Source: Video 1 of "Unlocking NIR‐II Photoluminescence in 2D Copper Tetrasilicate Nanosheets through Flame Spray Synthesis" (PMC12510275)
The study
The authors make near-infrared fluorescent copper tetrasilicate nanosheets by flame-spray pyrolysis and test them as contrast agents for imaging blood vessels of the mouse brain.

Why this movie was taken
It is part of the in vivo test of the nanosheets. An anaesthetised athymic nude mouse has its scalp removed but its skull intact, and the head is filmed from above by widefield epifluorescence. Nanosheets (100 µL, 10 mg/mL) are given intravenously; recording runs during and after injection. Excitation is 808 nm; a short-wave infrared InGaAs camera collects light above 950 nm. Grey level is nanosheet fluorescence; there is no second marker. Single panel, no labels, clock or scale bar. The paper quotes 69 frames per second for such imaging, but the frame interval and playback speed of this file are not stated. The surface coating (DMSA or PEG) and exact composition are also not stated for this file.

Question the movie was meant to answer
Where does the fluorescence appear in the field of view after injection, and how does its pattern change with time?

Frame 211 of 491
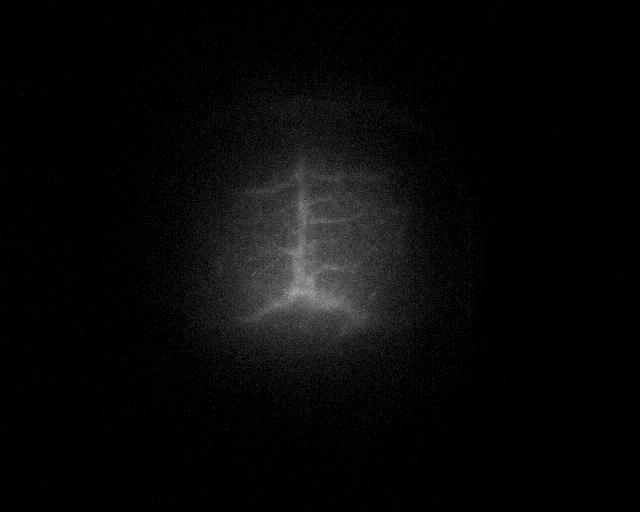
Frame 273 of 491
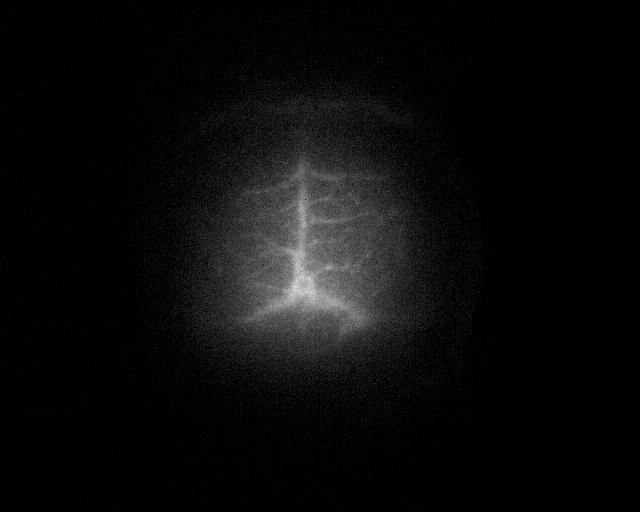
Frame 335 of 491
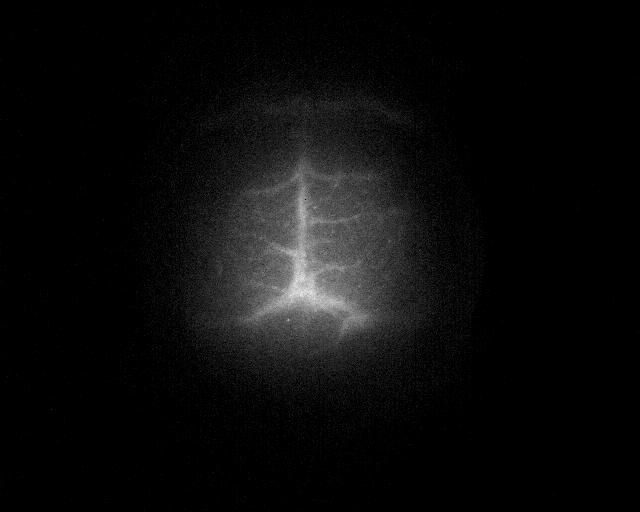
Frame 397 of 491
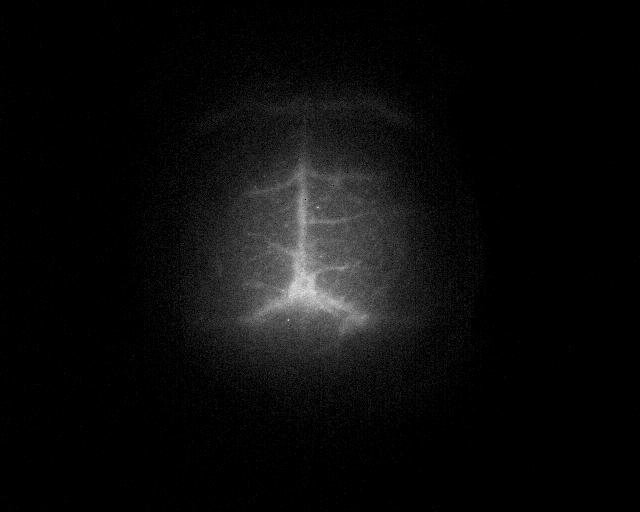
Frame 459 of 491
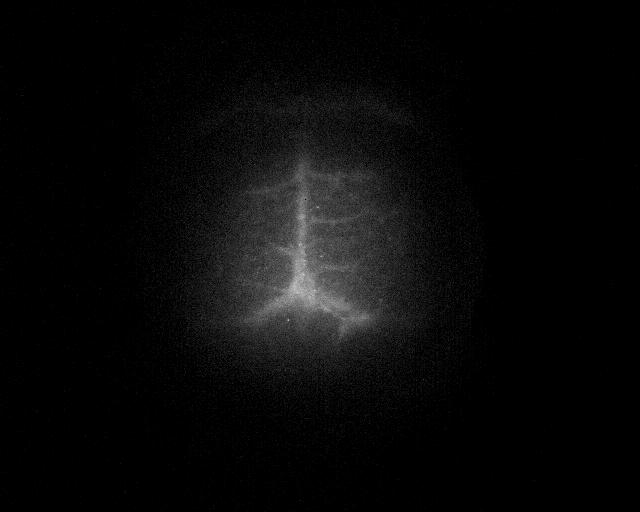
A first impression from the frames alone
One nanosheet cluster may trace an arteriole, capillary and venule in series through intact skull. Seen across the full sequence (notes): a bright point runs forward, slows more than tenfold by about frame 322, turns, creeps back along a curve, speeds up and reaches the sinus region by about frame 385. Known: blood is fast in arterioles, slow in capillaries and faster again in venules. Inference: one particle sampled the whole microcirculation, a scale the widefield glow cannot resolve. Brief sticking, a wall-crawling labelled cell, or two clusters joined into one track are alternatives.

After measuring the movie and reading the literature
One particle slows, turns and joins a vein
Through a mouse's intact skull, one glowing particle can be followed for 96 frames as it runs forward, slows at least eight-fold, makes a hairpin turn, speeds up and joins a vein, which fits a trip from a small artery to a vein, though the artery and the capillary were not themselves seen.

Blood runs fast in arterioles, slowly in capillaries and faster again in venules. Widefield imaging through skull mostly shows the glow of larger veins. Does one dot in this movie travel the whole sequence?

What could not be tested comes first. There is no depth information, no angiogram, and no stated clock or scale for this file. No second dot repeated the inbound limb or the hairpin above shifted-path controls. The arteriole and the capillary are therefore inferred.

The dot itself is real. Of 23 tracks of at least 8 points over the whole field, it is the only one above 40: 89-91 detections across 96 frames, with only single-frame gaps. Path scores are 531 here against at most 329 in other regions. Its weak point is the vein crossing at frames 302-306, where a second dot passes 5-6 pixels away and an identity swap cannot be excluded. After that the links are secure.

It enters from the rear at 4.0 pixels per frame, slows smoothly to 0.27 without stopping, makes a hairpin, creeps back near 0.55 and accelerates to 1.36 before meeting the rear vein at its sinus end. The slowing is 15-fold overall and 8-fold if the ambiguous crossing is left out. Other dots in that vein run toward the sinus. One fainter dot later used the outbound limb with the same speed profile; none of 30 shifted paths scored as high, although a reversed streak also crosses part of that limb. The venous end is thus well supported, and the acceleration there probably belongs to the vessel.

Artery-to-vein passage is the best reading, about 0.65; a true capillary, about 0.4. Motion in depth could mimic some of the slowing. Sticking is less likely because this dot never stops, but another dot in the movie did stop and restart.

The paper shows circulating dots in this movie and pools tracks into maps; it plots single tracks only for macrophages. The signature is already known: ultrasound-tracked microbubbles show the same U-shaped speed profile from arteriole to venule (PMC12799139), and a fluorescent droplet has been followed in a penetrating vessel (PMC9811471). What remains new is one optical example. Depth-resolved tracking or two-photon angiography at the hairpin would decide it.

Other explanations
1. Identity swap at the vein crossing, 302-306: about 10%. It would remove the first 4 px/frame leg but leave slowing from 2.1, hairpin and exit. Joining of different particles after 307: about 2%.
2. Dive along a penetrating vessel, so slow xy speed is partly projection: 30-40% as a contributor, compatible with artery-to-vein passage. PMC9811471 measured lateral and total speed separately for this reason. Steady spot width is a weak test at about one pixel.
3. Brief sticking or wall rolling: about 15%. For: another dot near (258,239) went 0.3, 0.0, 0.45 px/frame over frames 308-343, so stop-and-go occurs here, and the hairpin has no repeat. Also the sheets measure about 1 um by light scattering (Fig. S33d), and clusters would be larger. Against: this dot slows gradually and never stops; the outbound profile is shared by a second dot.
4. Arteriole-venule shunt or small venular loop without capillary: about 15%; unresolvable.
5. Skull or meningeal vessel: 10-15%; no depth.
6. Labelled or particle-eating cell: about 2%; too fast for crawling.
Rivals overlap, so they do not sum to one.

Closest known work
Nearest: PMC12799139 (SCaRe, PNAS 2026; opened; 2024 preprint PMC11261989 seen in search only). Same: one circulating particle followed through skull from arteriole through capillary to venule, with a U-shaped speed profile. Differs: ultrasound microbubbles, deep vessels, many paths. Left as new: one NIR-II fluorescence example from a single camera, n=1, with artery and capillary inferred.
PMC9811471 (opened): one fluorescent micro-droplet tracked in 3D in a penetrating vessel through skull, lateral and total speed over time; in the passages read, not artery to vein.
PMC9797555 (opened): bead tracking in 3D, pooled maps in passages read.
PMC13237839 (opened): review; no such passage in the parts read.
PMC13308621: search only.

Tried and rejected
Constant-velocity chain from frame 314 stopped after 2 points through strict gating. Artery/vein labelling by bolus arrival, PCA and early-minus-late images did not resolve the inbound limb; no convincing heartbeat or breathing peak to set the frame rate. Inbound and hairpin repeats did not beat shifted paths. With a +/-40-frame exclusion the outbound repeat is lost (best 0.76, 16 of 30 shifted paths as high), because this excludes the dot at about 409, 37 frames after the first; with +/-25 frames it stands out. This rests on one dot. Spot width as a depth gauge: uninformative. Search for other whole transits over the full field: none.

